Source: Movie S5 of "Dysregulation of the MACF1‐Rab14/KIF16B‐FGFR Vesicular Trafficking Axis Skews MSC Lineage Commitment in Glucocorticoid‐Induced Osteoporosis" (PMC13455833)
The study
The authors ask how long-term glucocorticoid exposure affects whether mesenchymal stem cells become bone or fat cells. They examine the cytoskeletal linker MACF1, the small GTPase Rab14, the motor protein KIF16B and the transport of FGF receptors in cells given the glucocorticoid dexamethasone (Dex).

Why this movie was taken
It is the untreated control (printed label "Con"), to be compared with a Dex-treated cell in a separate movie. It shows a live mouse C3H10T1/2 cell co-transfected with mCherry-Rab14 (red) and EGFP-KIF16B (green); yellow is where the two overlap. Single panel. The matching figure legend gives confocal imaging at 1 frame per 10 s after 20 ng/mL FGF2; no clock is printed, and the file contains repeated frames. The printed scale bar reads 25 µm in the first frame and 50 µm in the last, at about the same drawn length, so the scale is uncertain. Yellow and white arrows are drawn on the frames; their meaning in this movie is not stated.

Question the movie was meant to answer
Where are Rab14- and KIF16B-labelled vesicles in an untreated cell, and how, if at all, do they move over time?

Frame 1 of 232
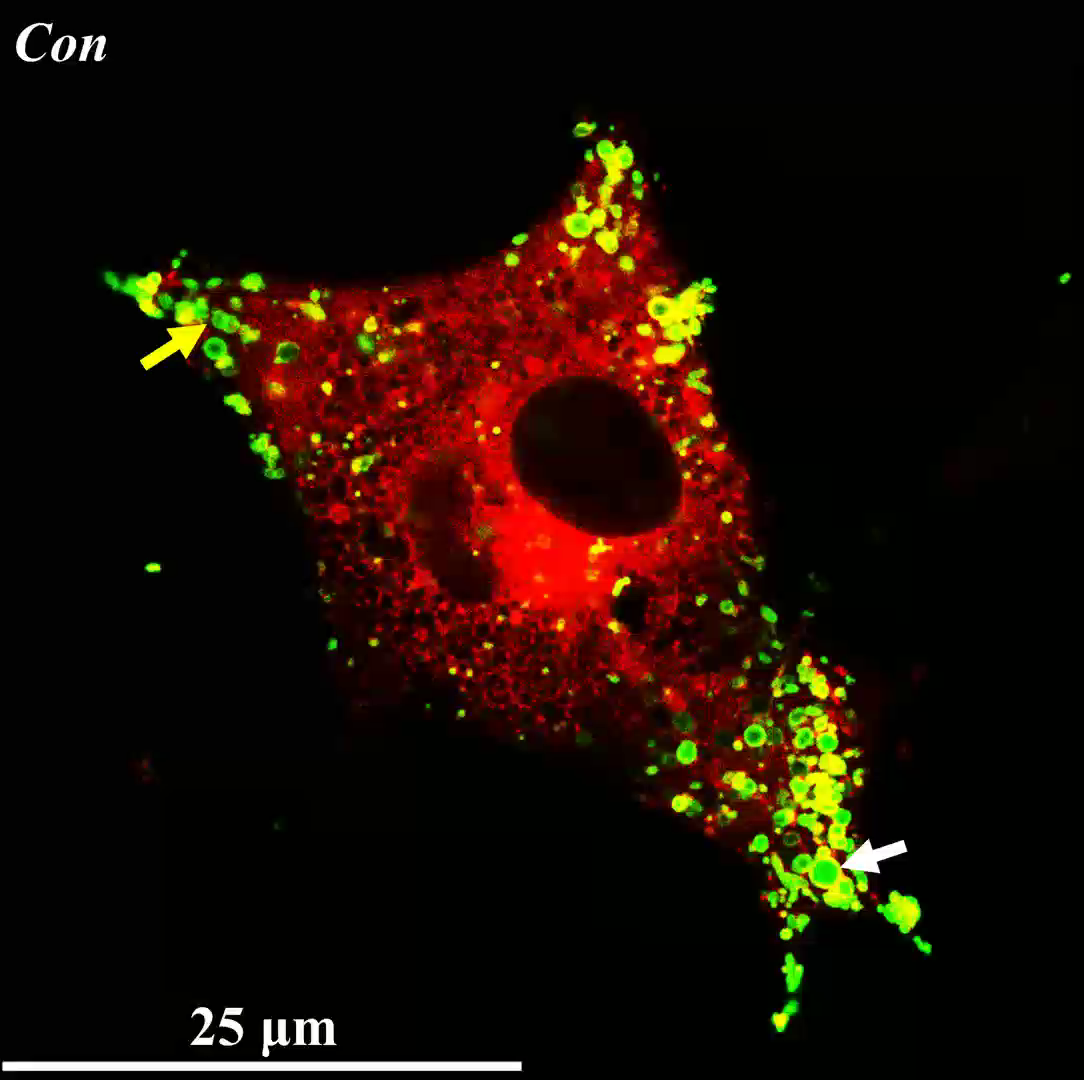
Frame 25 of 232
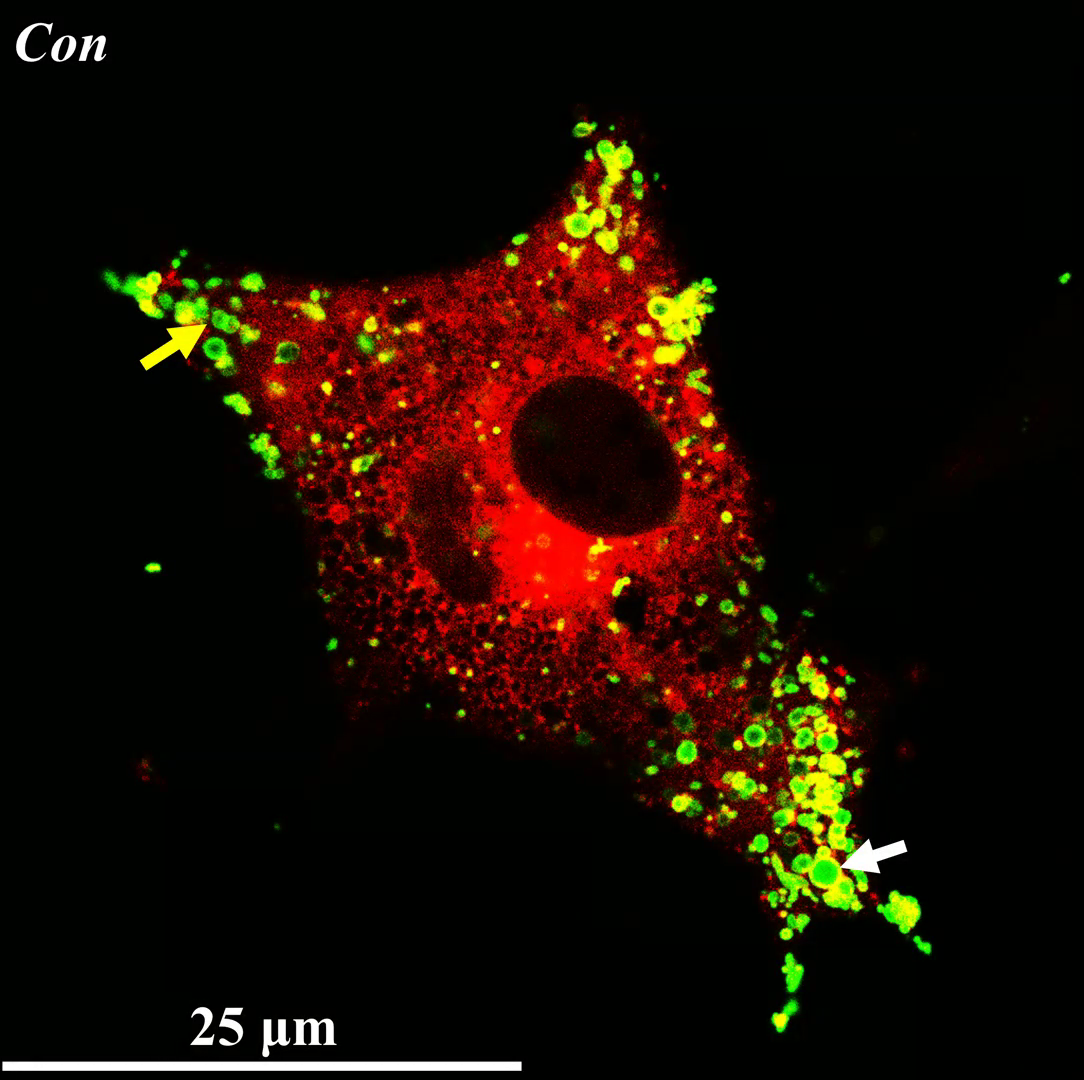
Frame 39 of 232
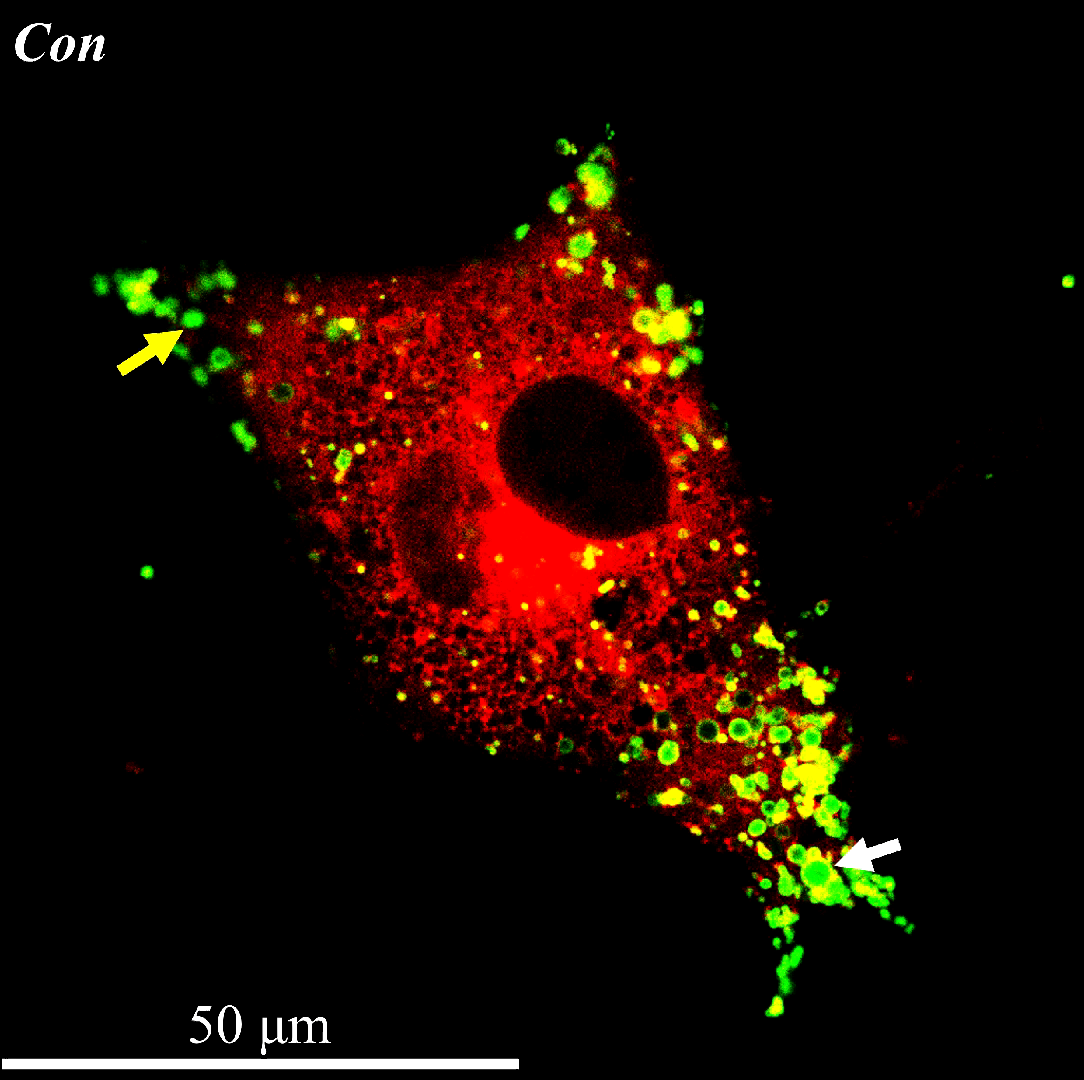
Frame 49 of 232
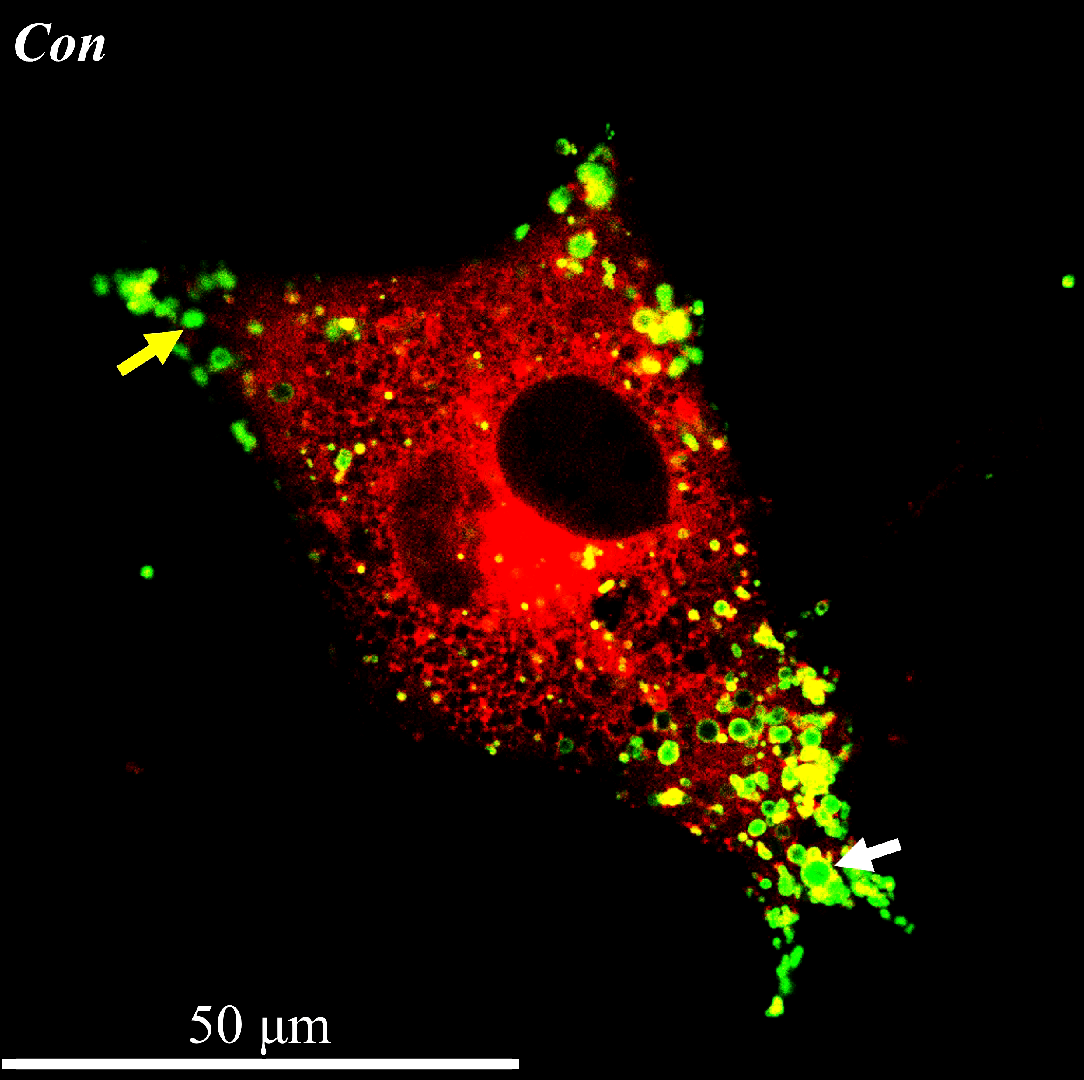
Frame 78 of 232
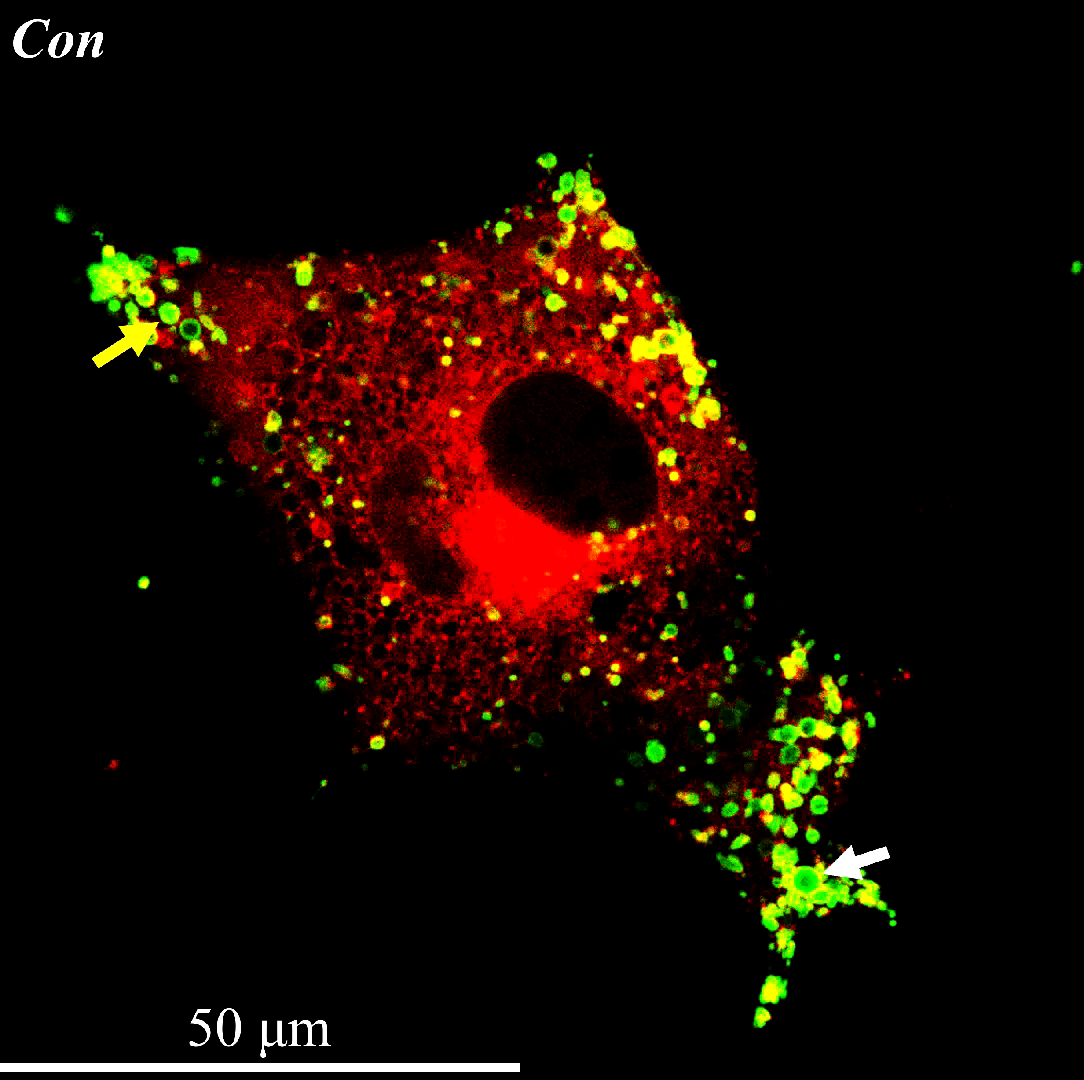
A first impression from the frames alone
The flank clears as the left tip fills, yet another sharp corner never collects KIF16B cargo. Seen: at frame 1 KIF16B rings are scattered along the left flank well behind the tip. By 169-230 the flank has straightened and holds few, while the left tip is dense and double-labelled. A lower-left corner also becomes sharp, but from about frame 91 to the end it carries only a few puncta, some Rab14-rich. Inference: corner shape or local retraction alone may not be enough to gather cargo; corners could differ in microtubule plus ends or adhesions. MACF1 guiding plus ends to selected adhesions is one possible cause, since its relative guides microtubules to adhesions in other cells. Local supply is the main alternative, because the lower-left corner had few KIF16B vesicles to begin with.

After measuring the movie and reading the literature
Motor-coated vesicles leave one edge, fill one tip
In one untreated cell (no replicate), vesicles carrying the motor KIF16B disappear from the left side and top of the imaged plane while the left tip fills up, and a second corner said never to collect them in fact gains a few.

This movie shows one untreated cell expressing fluorescent KIF16B, a motor that walks towards microtubule plus ends. The first reader saw the left flank lose vesicles as the left tip filled, and a second sharp corner that never filled. They suggested that corners differ in microtubules or adhesions, perhaps through MACF1. Those structures are not labelled, vesicles cannot be followed across 14 images, and there is no second control cell, so no cause can be tested here.

The first half stands in this one cell. After registration and masking of the drawn arrow, green signal along the left flank falls about 30-fold (1969 to 59 pixels) and signal in the tip region doubles (2413 to 5385). Both trends survive three thresholds and correction for a focus index and nuclear red level. The tip region also spreads, so its packing stays near 40%, and brighter red everywhere makes its double labelling uncertain.

The second half fails. The lower-left corner rises from 61 pixels to 347-483 in images 8 to 13, then drops in a blurred last image; the rise is not significant at the strictest threshold. Close-ups show one large ring and a few puncta. It stays far poorer than the tip. It was already pointed, though dim, in the first image.

Clearing is wider than the flank: the left interior, top edge and top corner lose vesicles, while the right edge stays level and total green falls 17%. 

Two tests went against simple explanations. With the time trend removed, tip and flank rise and fall together (+0.62), which does not look like one feeding the other and does look like shared focus or brightness. And nearby supply predicts the gain at only 2 of 4 ends: the top corner, rich at the start, lost signal, and the richest end, the tail, gained little. So I give redistribution of plus-end motor cargo with changing cell shape only about 45%, and focus or display drift as main cause about 30%.

Peripheral vesicles are described as typical of KIF16B overexpression (PMC10494930), and the source paper reports peripheral Rab14-KIF16B overlap in control cells. What is left as new is only that ends of one cell change unequally. The Dex cell, the sole other movie with these labels, does not repeat it (0 of 1). Figure 6F could not be viewed. MACF1-guided capture is not excluded but has no support here, and its premise, a corner that collects nothing, is wrong.

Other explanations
1) Slow focus or display change (about 30% as main cause; very likely contributes). For: interior and top edge clear too, last image blurred, nuclear red up several-fold, total green down 17%, flank correlates with the focus index (rho +0.69), and tip and flank covary after detrending. Against: trends persist after focus correction and without the first and last images; right edge level; debris dot stays 10.6-14.6 px wide, though a saturated dot is a weak focus gauge. 
2) Passive gathering as the flank flattens and the tip region spreads (about 15% alone). For: tip occupancy constant while area rises 2.5-fold. Against: vesicles well inside the edge vanish too, and a fixed circle at the tip still gains. 
3) Selective capture by plus ends or adhesions guided by MACF1 (about 5%). For: ACF7/MACF1 targets microtubules to adhesions (PMC5476826, abstract only); ends do differ, and supply alone does not explain the difference. Against: its premise, a corner that never collects, is wrong here; no relevant label. 
4) Other, including vesicle loss or unequal microtubules without MACF1 (about 5%).

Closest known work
PMC10494930 (opened, passages), nearest: KIF16B on Rab14-positive vesicles in macrophages; it calls peripheral localization of vesicles typical for KIF16B overexpression and cites Hoepfner 2005 (not opened) for endosomes at microtubule plus ends in the HeLa cell periphery. Same: motor, partner, peripheral gathering. Differs: cell type and cargo. Left as new: only that, in one cell, ends gain or lose unequally over time. 
PMC13455833 (source, opened): peripheral colocalization in control cells. 
PMC5476826 (not opened, abstract): ACF7 targets plus ends to focal adhesions; relevant only to the unsupported mechanism. 
PMC3240744 (not opened, abstract): Arl8 and SKIP link lysosomes to kinesin-1; an analogy only.

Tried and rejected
Rejected: local supply as a full explanation (fits 2 of 4 ends); flank-to-tip transfer as shown (detrended correlation is positive); progressive sharpening of the corner (angles 60-135 degrees, no steady trend). A first arrow mask and an unsigned blob detector failed and were fixed. Tracking single rings was not attempted: at the 0.35-1 um/s the paper reports for FGFR1 vesicles, 14 images are too sparse. Eight literature searches found no closer case.

